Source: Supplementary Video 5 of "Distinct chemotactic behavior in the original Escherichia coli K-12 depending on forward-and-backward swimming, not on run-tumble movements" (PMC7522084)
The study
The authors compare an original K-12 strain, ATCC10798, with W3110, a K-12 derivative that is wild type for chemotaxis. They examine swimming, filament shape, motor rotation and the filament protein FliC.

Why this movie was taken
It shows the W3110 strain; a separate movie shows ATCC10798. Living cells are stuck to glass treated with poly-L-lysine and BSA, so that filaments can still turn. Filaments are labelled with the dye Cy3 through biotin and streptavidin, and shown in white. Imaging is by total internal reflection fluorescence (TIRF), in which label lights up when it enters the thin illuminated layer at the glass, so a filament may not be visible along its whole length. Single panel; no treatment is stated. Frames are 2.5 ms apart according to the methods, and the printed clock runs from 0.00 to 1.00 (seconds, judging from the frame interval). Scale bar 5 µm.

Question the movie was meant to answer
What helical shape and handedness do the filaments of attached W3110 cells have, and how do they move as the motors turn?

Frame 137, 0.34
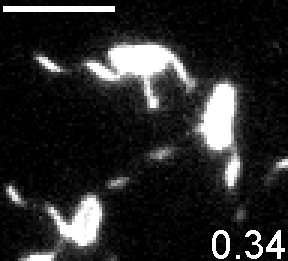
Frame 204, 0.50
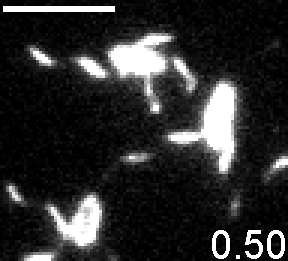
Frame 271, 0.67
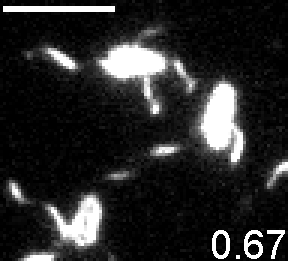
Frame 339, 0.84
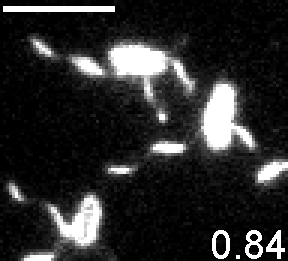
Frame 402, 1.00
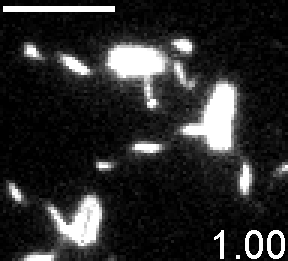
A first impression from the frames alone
Filament bows into a loop, shrinks to a faint piece, then sends a kinked segment outward. Seen: the curved turn at the flank widens into an arc leaving the mid-flank (frames 275, 287), fades to a short faint piece (298, 310, 321), and is followed by a bright bent segment with two limbs at different angles (333) that has moved to the field edge by 339 while a new turn emerges. Inference: this could be a polymorphic change followed by recovery of the normal form, with the bend as a travelling junction between forms. The alternative is a normal filament that lifted off the glass and landed again. The transient shape is short-lived and has too few turns to classify, so the form W3110 enters under clockwise torque remains unresolved here.

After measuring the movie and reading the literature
A flagellum reverses, stalls, loops, then recovers
In one recorded event, a tail filament of a glued-down E. coli cell ran backwards for two or three waves, stopped turning, bent into a loop at its base, mostly left the lit layer for about 0.1 s, then swung back through a bent shape and resumed normal turning; why it stalled is untested.

The tests that would settle the cause could not be run: the hook, the motor and any filament above the lit layer are invisible. Everything here rests on one event in one filament.

The first reader saw correctly: the lower filament of the right-hand cell bows into a loop, shrinks to a faint piece and comes back through a bent shape. What the sampled frames missed comes just before. For 229 frames the filament sends waves outward at 83-97 Hz as a left-handed helix. Around frame 230 the wave stops and creeps back, and two or three waves run towards the cell with the left-handed slant kept in 12 of 12 detections. Inward waves on such a helix mean that the motor had reversed.

The filament then stands still for about 33 ms. Its base widens into the loop as the far end fades. For 90 ms a faint piece remains, showing no rotation, while the same measurement finds 88 Hz in the cell's other filament. That interval is not wholly quiet: the piece slowly brightens and a spot on the flank changes.

Near frame 326 a bright bent piece moves out at about 73 µm/s, slower than a wave, with a segment of different slant behind it. From 345 left-handed outward waves return on an axis turned about 48 degrees, which later swings back.

The reader's idea, a change of form with a travelling junction, stays open. Video 7 passes through an almost identical bent shape on its way to the normal form, which the authors call a mixed filament. But no right-handed turns are resolved here.

The order of events fits better with a switch followed by stall and basal bending, as in PMC5703839, where some filaments stop for about 30 ms, are swung from the base without rotating, and return to normal; E. coli is included. Against this, our filament turns backwards before stopping, the rough loop radius is larger than theirs, and two other stalls in this movie showed no loop in the frames viewed. Snagging is not excluded. The whole sequence appears in none of the four other movies opened.

The source paper reports switching and form changes, but in what I read not this event; Supplementary Fig. 2 was read only as a caption. What is left as new is modest: a 2.5 ms view of one such event, with a backward-turning phase before the stop.

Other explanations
1. Change of helical form with a travelling junction (the reader's reading; can coexist with the best explanation; ~50% that some right-handed stretch existed). For: crossed limbs at 338-341, slow translation, same bent shape in Video 7, which the authors call right- and left-handed parts in one filament. Against: 0 right-handed turns resolved in 1 event; a curved normal turn near the glass, or overlap with the edge filament, can also look bent. Deciding test (depth imaging) cannot be run.
2. Snagging on glass or on the neighbouring edge filament as the cause of the stall (~22%). For: filament still in 260-272 and 289-324; edge filament present throughout. Against: reversal precedes the standstill. Not excluded.
3. A normal spinning filament that only lifted and landed (~13%). For: far end fades. Against: waves reverse first and the remaining piece shows no rotation peak.
4. Coiled form (~10%, a version of 1). Arc fits of 1.1-1.5 µm (2.55 at frame 287) do not match 0.78 µm, but body glare pulls the fit, so this is no test.
5. Camera or editing artefact (<2%): other filaments turn normally, no repeated frames.

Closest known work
PMC5703839 (opened in passages; hook locking in Salmonella and E. coli): nearest. Same: switch, brief stop, reorientation from the base without rotation, strong basal bend, incomplete cases (14 of 146 switches) returning to normal. Different, and what is left as new: a glued cell under TIRF at 2.5 ms instead of 33 ms, and 2-3 inward waves on a still left-handed filament before the stop; n = 1.
PMC7522084 (source paper, opened): same strain and method; form changes and mixed bent filaments reported. Different: no standstill-and-loop stage described.
PMC7326100 (search result only, not opened): reversal without motor switching; differs because waves reverse here.
PMC94620 (tried, not in the open collection): not compared.

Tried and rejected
Circle fit of the loop: 1.1-1.5 µm, 2.55 at frame 287, pulled by body glare; not used to choose a form. First left-filament probe (55,56) was off the filament and found no peak; repeated at (58,48), where it worked. Far-spot centroids are contaminated by the edge filament, so fading was judged from checks. Tilt at 373-402 is weaker and of mixed sign. "Completely motionless" for 289-324 was narrowed to "no rotation seen in the faint piece", because of slow brightening and the changing flank spot. Two stalls of the top cell's left filament had no loop in the frames viewed; gaps in the top cell's upper-right filament were not analysed.

